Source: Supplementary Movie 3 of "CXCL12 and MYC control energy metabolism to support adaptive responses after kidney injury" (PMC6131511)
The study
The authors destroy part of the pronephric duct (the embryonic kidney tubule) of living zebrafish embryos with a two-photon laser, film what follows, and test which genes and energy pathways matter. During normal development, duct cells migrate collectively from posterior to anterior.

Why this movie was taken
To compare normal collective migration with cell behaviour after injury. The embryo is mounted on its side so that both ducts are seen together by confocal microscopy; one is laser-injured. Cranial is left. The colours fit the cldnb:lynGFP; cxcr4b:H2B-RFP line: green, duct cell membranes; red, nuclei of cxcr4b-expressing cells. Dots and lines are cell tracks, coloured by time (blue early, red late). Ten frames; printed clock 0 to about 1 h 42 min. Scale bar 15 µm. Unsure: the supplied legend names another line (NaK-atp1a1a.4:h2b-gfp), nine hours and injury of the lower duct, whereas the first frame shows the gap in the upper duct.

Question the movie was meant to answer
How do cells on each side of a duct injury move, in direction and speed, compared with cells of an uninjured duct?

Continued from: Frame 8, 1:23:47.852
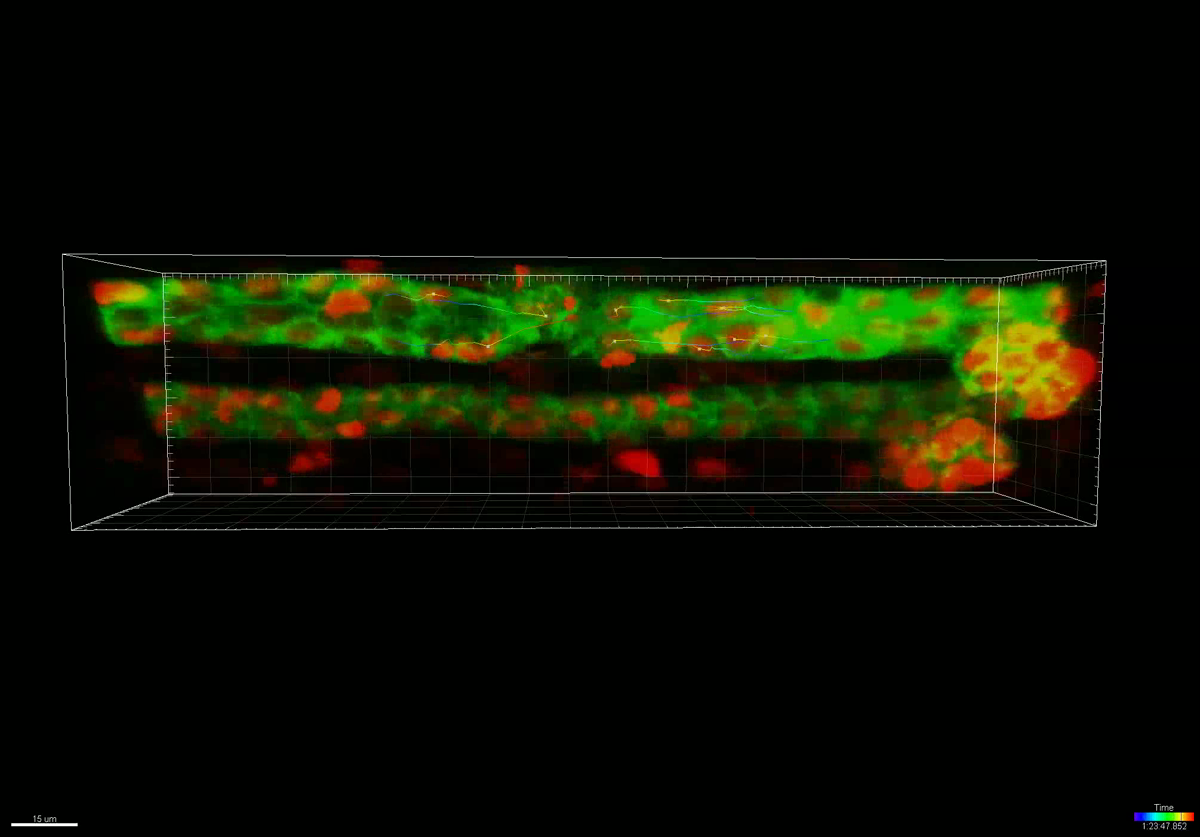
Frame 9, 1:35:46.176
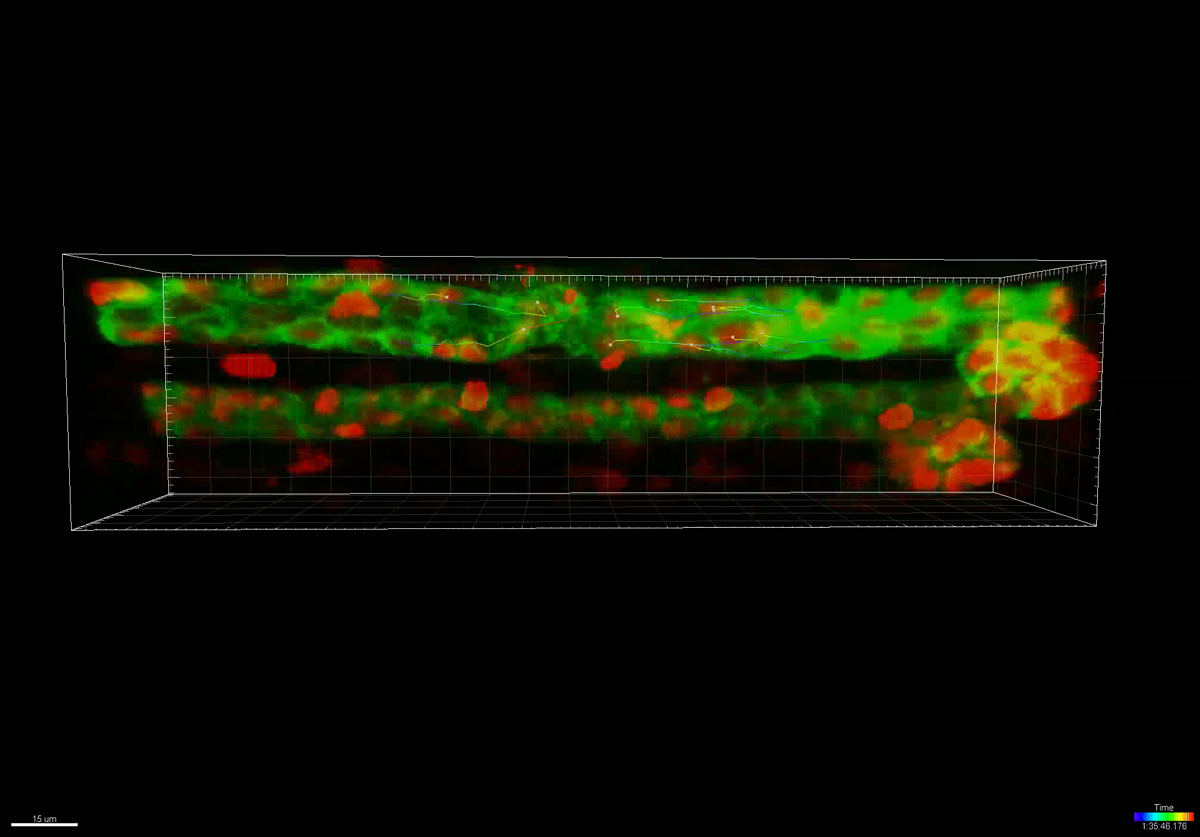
The wound-side advance now comes mainly from one anterior cell, while the cells at both tips change course. That cell's track moves about 8 µm tailward and 4 µm across the duct (about 46 µm/h), and a nucleus at its new position has left the lagging cluster, whose other two nuclei stay behind. Neighbours can therefore rearrange rather than advance in a rigid row.

The previous anterior leader shifts about 3 µm sideways and 2 µm headward. The posterior front cells gain 1 µm or less, while several followers still gain about 2 µm. Crowding at the front, or local contact guidance, could redirect the leaders. The closest tracked cells remain roughly 16 µm apart, and dim membrane signal between the stumps does not establish a seal. The anterior stump stays distended, about 17 µm across.

The bright nucleus in the posterior stump, earlier round, is now drawn out into an elongated shape, as a crawling leukocyte's can be, though its identity is not shown.

Intact-duct nuclei barely move. Several large nuclei appear at once near that duct while its own nuclei stay in view, so passing blood cells or leukocytes explain them better than a shift in depth.

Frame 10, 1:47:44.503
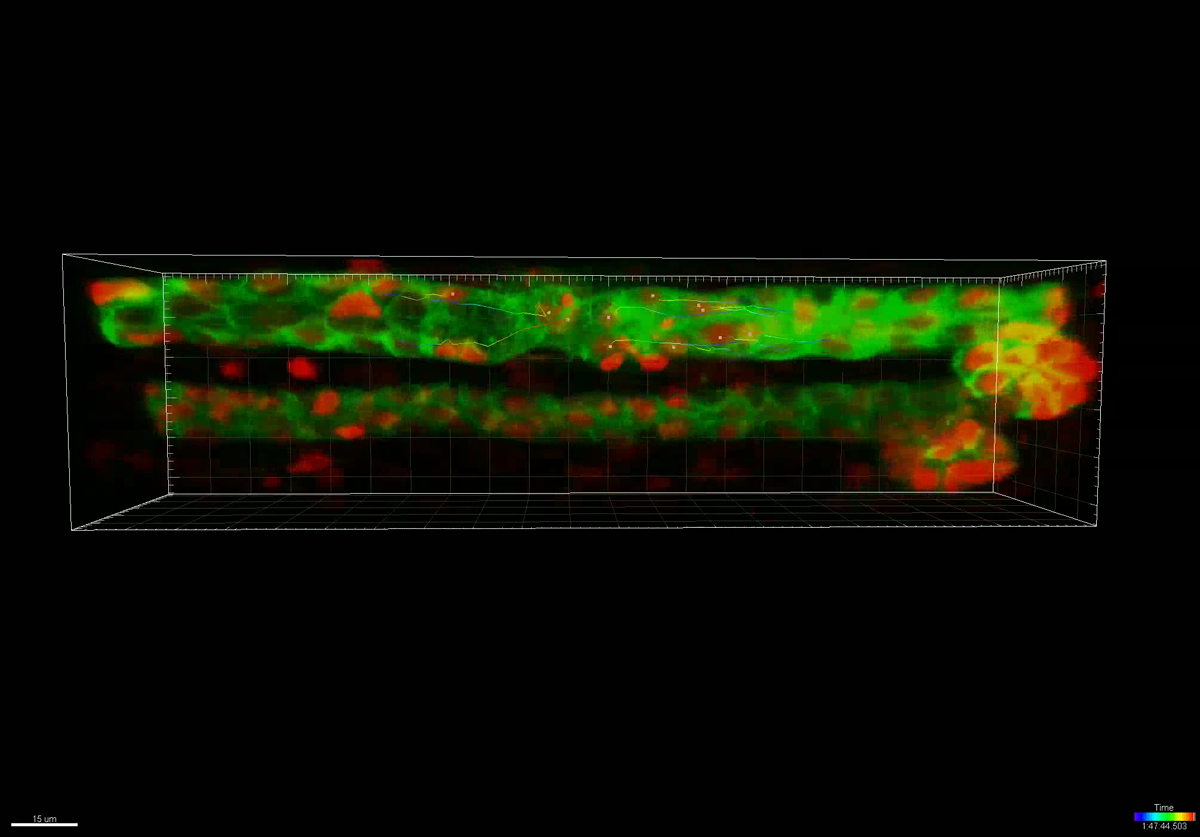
Convergence speeds up again because the anterior cell that broke from its cluster overtakes the previous leader. It moves about 10 µm tailward (roughly 50 µm/h), the fastest step of any tracked cell, while the old leader turns back toward the wound but gains only about 3 µm (14 µm/h). The leader's sideways detour was therefore brief, and the front position has changed hands, so leading is not a fixed role here. Posterior front cells gain 0–2 µm headward, whereas several followers gain 2.5–4 µm (12–20 µm/h), so cells are packing up behind the front. The closest tracked cells are now about 9 µm apart.

Membrane signal across the former gap is now about as strong as in the thinned anterior stump, though weaker than in the posterior one, so contact is plausible but no seal is shown. The anterior stump remains distended, about 17 µm across with its centre at its dimmest; drainage has probably not resumed. Intact-duct nuclei barely shift.

Most of the large nuclei near the intact duct have vanished while its own nuclei stay in view, as transient blood cells or leukocytes would. The elongated bright nucleus has left the posterior stump's interior and one now lies just outside it, about 8 µm away, possibly the same leukocyte.

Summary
The pronephric duct is an epithelial tube whose cells normally migrate headward as a connected collective. Injury created two free edges, and cells on both sides advanced into the gap. By 12 minutes anterior cells had reversed tailward, while posterior cells moved headward, faster than their uninjured counterparts. From 24 to 48 minutes cells nearest the wound generally outpaced those behind. The advance was intermittent: posterior cells led at 36 minutes, the anterior leader recovered at 48, and one posterior leader stalled at 60 before moving again. From about 72 minutes the anterior stump swelled and its centre thinned, probably because filtrate was trapped above the break. Later, one anterior cell left its cluster and overtook the previous leader, and posterior followers caught up with the front. By 1:47:44 the nearest tracked cells were about 9 µm apart; membrane signal spanned the former gap, but neither a seal nor a reopened lumen was established. Continued movement argues against recoil alone, and the reversal preceded the swelling. Active crawling with pulling through junctions is my favoured explanation, but protrusions, forces and polarity were not visible.

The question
Cells on both sides move toward the injury. From 0:00:00 to 1:47:44, tracked anterior cells travel roughly 16–39 µm tailward (9–22 µm/h), with a final burst near 50 µm/h. Posterior cells travel about 16–31 µm headward (9–17 µm/h), with bursts of 30–35 µm/h. Recognisable intact-duct nuclei move 4–5 µm headward (about 2–3 µm/h), except in the most posterior part, which barely moves; labelled tissue beside the duct stays in place, so this is migration more than drift. An uninjured duct in the authors' Supplementary Movie 4 moves at a similar 2–3 µm/h. The movie answers direction clearly and speed fairly well, but injured-duct tracks are few and selected, and there is one embryo. The 12- and 24-minute frames show the reversal and speed difference; comparing first and last shows net convergence.

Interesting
First, the reversal fades with distance. A bright nucleus roughly 45 µm anterior to the initial wound edge shifts about 12 µm tailward, while nuclei at the cranial end move only about 1–3 µm. The duct between them must stretch or rearrange; in an earlier laser study stretch was greatest about 100 µm from the edge (PMC4092191). I am moderately confident; dense tracking, junction-tension reporters and laser cuts behind the edge could test this.

Second, the anterior stump swells from about 14.5 to 17 µm and its centre dims by about 40% after 48 minutes, while the posterior stump does not change. Trapped filtrate is likely and could push anterior cells tailward late in the movie; flattening by migration would also thin the wall. Confidence is moderate; blocking filtration and a luminal dye would separate these.

Third, leadership is not fixed: one cell leaves its neighbours and takes the front. Confidence is moderate, because the tracks and a separating nucleus agree; mosaic membrane and actin labels with faster imaging would show how it moves.

Fourth, small H2B-labelled bodies appear at the anterior edge by 12 minutes and persist, and bright nuclei linger, stretch and relocate around the posterior stump. The former could be fragments of dying cells, the latter leukocytes. Confidence is low; a caspase reporter and macrophage or neutrophil lines could identify them.

